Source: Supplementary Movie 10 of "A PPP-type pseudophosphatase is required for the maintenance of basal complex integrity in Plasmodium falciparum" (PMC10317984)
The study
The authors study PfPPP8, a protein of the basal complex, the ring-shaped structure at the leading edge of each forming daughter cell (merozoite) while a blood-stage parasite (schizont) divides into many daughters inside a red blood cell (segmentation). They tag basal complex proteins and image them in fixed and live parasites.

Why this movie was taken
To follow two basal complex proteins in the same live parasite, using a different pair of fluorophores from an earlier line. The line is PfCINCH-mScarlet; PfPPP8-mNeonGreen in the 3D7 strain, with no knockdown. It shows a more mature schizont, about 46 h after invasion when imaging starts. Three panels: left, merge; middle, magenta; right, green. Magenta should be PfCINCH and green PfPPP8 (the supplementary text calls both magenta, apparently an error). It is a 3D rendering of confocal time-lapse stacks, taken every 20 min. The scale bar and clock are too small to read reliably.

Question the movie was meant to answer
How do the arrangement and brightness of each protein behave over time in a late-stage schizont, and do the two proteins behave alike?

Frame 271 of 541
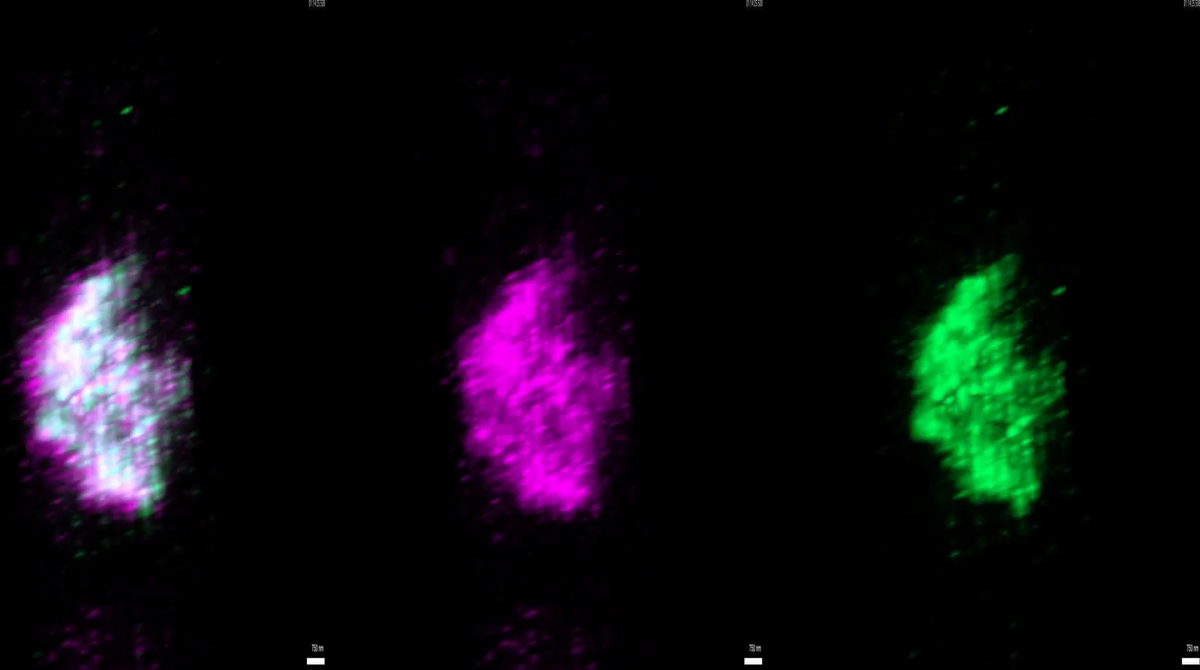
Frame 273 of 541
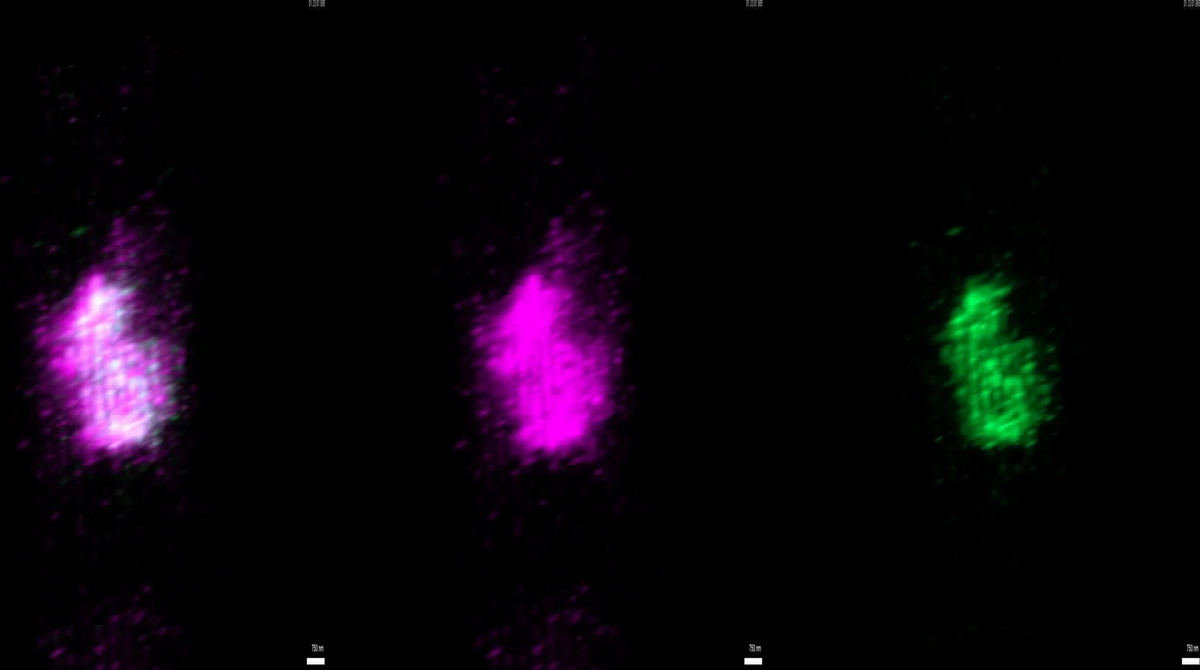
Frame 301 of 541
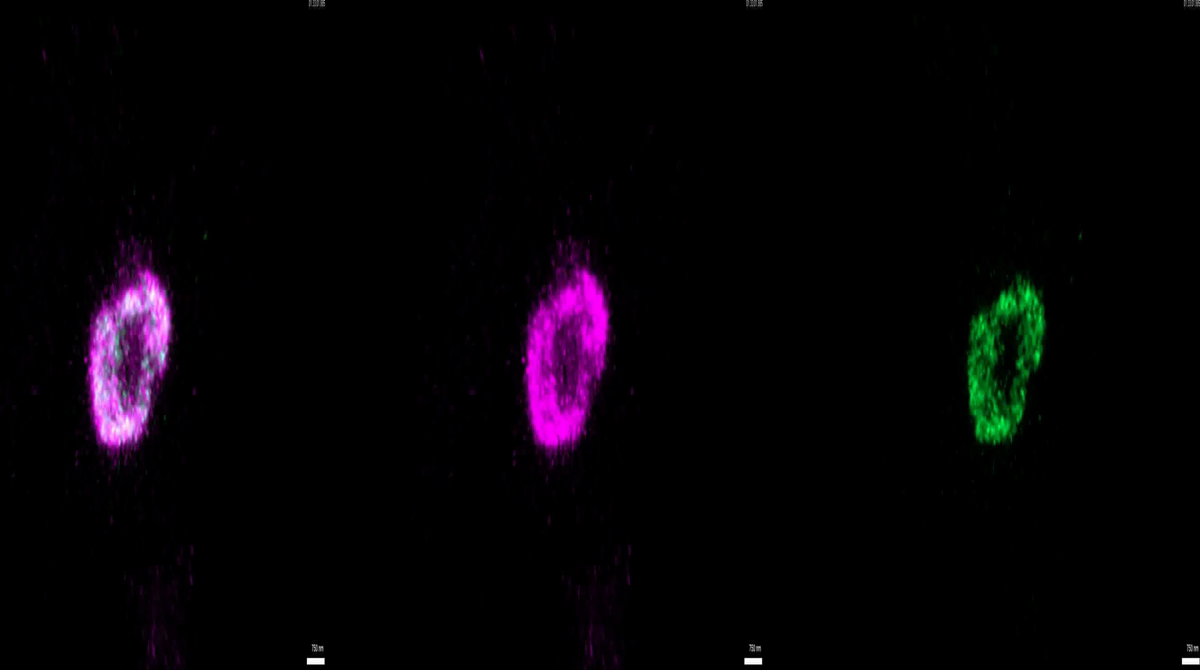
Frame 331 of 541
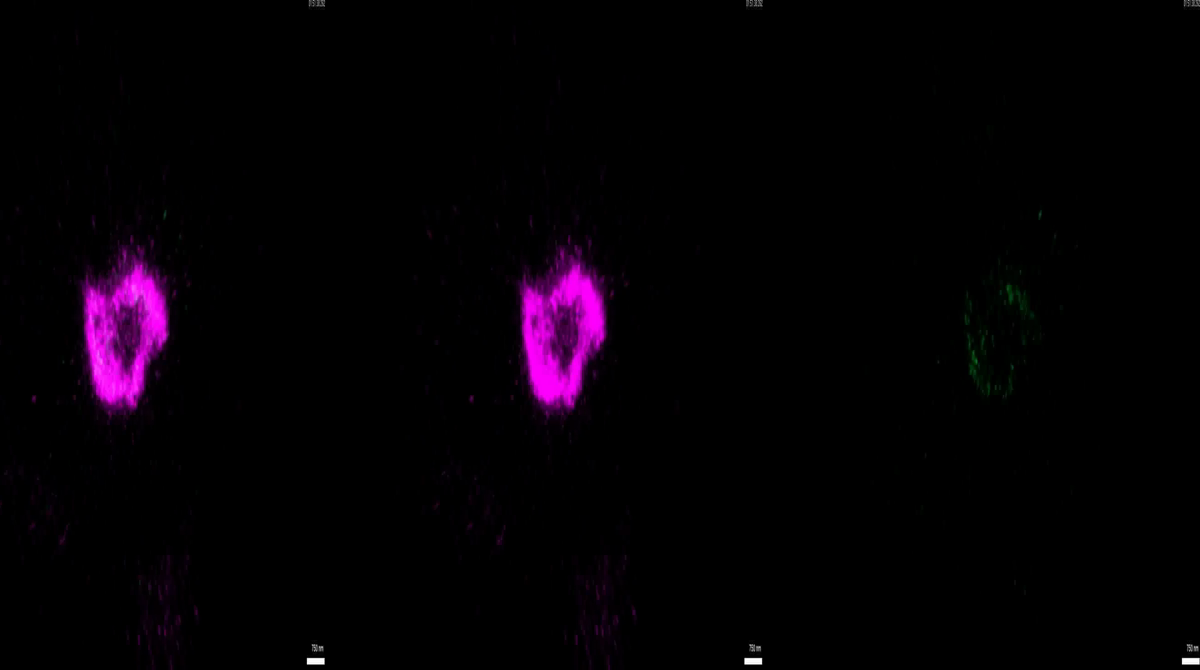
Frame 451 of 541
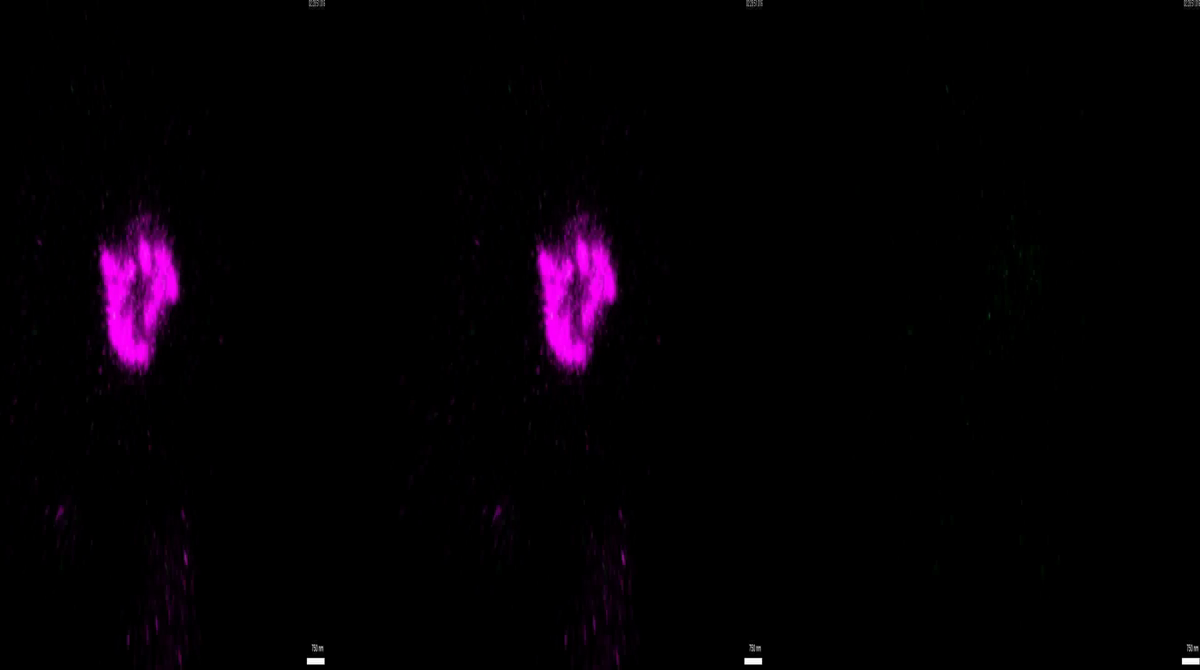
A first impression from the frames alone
PfPPP8 disappears from the rings in steps before egress while PfCINCH stays. Seen: PfPPP8 is bright through frame 271. It drops at the next stack (frame 273), is reduced to sparse grains by 331, and is almost undetectable from 395. PfCINCH remains bright in the same shell throughout. The daughters are still clustered until after frame 483, so the loss precedes egress by several stacks. No new PfPPP8 pool appears in the hollow or around the cluster. Inference: a late basal complex is remodelled and does not simply shrink. PfPPP8 may be degraded, or released and diluted, near the end of contraction, perhaps on one schizont-wide cue. Holding strong for five stacks and then collapsing fits poorly with steady bleaching. One caution is that the PfPPP8-channel speck outside the parasite also becomes fainter and is gone late, so bleaching or a detection change is not fully excluded.

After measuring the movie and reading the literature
One division-ring protein vanishes before parasites burst out
As the rings that pinch off daughter malaria parasites finish tightening, one ring protein (PfPPP8) disappears from the rings within about an hour while its partner (PfCINCH) stays bright, before the daughters scatter; the source paper already reports and plots this for this very parasite.

During malaria segmentation each daughter is bounded by a basal complex ring that expands, then contracts. The first reader saw PfPPP8 leave these rings before egress while PfCINCH stayed. That is correct, and it is the paper's own stated result for this movie.

What was not tested comes first. There is no mNeonGreen light-dose control, no stable mNeonGreen marker and no protease or proteasome inhibitor, so the route and trigger of the loss are unknown.

The movie has ten stacks; other change is camera rotation. Across stack boundaries PfPPP8 holds for five stacks, then falls to 0.54, 0.15 and 0.39 of its previous value at frames 272, 331 and 392, while PfCINCH changes by 5% or less. Merozoites scatter at frame 512, about 80 min after the first drop. The 'steps' are 20-minute samples. Loss is fairly even round the shell in this one cell, with no green gain in the hollow.

Some measurements go the other way. Halo green rises slightly at frame 360 (0.11 to 0.16), still below its start. The external speck survives the largest drop but goes with the last, so the last step may be partly detection. Black clipping makes the end look near zero, whereas the paper's measure levels off near 0.2; saturation hides PfCINCH's near-threefold rise.

Selective loss appears in 4 of 4 late-contraction cells measured (Movies 7, 8, 10, 11), and before scattering in 3 of 3 that show scattering. In Movie 7 a young neighbour brightens in the same field as the older cell dims. In Movie 9, a younger cell, PfPPP8-mCherry weakens but does not disappear. The shape differs: level then collapse in 2 of 4 (both mNeonGreen), mixed in Movie 8 and gradual in Movie 7 (both mCherry). Some mCherry bleaching could contribute there.

The paper plots this exact cell in Supplementary Fig. 12a and c and ten cells in b and d, which fall at different stacks; Supplementary Fig. 11 gives seven mCherry cells. Its text argues against bleaching. Blot and expansion microscopy support loss of the protein. Degradation, as opposed to release into a dim pool, rests on the blot of a tagged protein.

The nearest other work differs: PfMyoJ and PfSLACR leave merozoites without degradation, and Toxoplasma BCC3 and BCC4 vanish around the end of division.

What might remain new is a switch-like loss within each schizont, but half of the movies do not show it clearly. Low score: real, repeated, already published.

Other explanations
Photobleaching, about 3%: against - level then collapse here and in Movie 11; a young neighbour brightens in the same field (Movie 7); 10 cells fall at different stacks; fixed cells and blots agree. For - no dose control; the mCherry cells show a gradual early fall (Movie 8 PfPPP8/PfCINCH 0.91 to 0.34 by frame 113, before its collapse); Movie 9 summed PfPPP8-mCherry falls from 548 at frame 301 to 363 at 556 with no disappearance, although view changes and the paper's own mean for that cell is about flat. Some mCherry bleaching could add to those movies.
Detection, focus or display change, about 2% as the only cause: against - PfCINCH steady in the same mask, speck survives the big drop. For - the speck goes with the last step, and black clipping exaggerates the floor.
Release and dilution without degradation, about 10-15%: for - a dim pool could lie under the black level; slight halo rise at frame 360. Against - no gain in the hollow, blot band lost.
Loss of the tag only, by cleavage or pH, about 5%: against - mCherry, mNeonGreen and V5 signals all disappear. Not excluded, because every assay reads a tag.

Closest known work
PMC10317984 (opened; source): same cell, same loss, same conclusion. Left over: the text describes an averaged steady decrease (that wording was for mCherry) and does not discuss abruptness or evenness over the shell.
PMC11175456 (passages opened): PfMyoJ and PfSLACR leave individual merozoites late but are kept in the schizont, not degraded; contrasts with PfPPP8.
PMC9360017 (passages opened): Toxoplasma BCC4 sits on budding daughter basal complexes and disappears upon emergence of daughters, BCC3 at the end of division; same kind of stage-limited component, other organism.
PMC6522492 and PMC8653832 (abstracts only): PfCINCH and PfMORN1 background.

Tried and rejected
Whole-panel sums mixed rotation with brightness, so boundary frame pairs and a merge-panel mask were used. A cross-panel mask failed on panel size. Clock crops unreadable. 'Steps' are the 20-min sampling and not shown to be molecular steps. A relocated pool was sought in hollow and halo; no clear gain. Movie 7-9 and 11 sums are not view-matched, so only large changes are used.

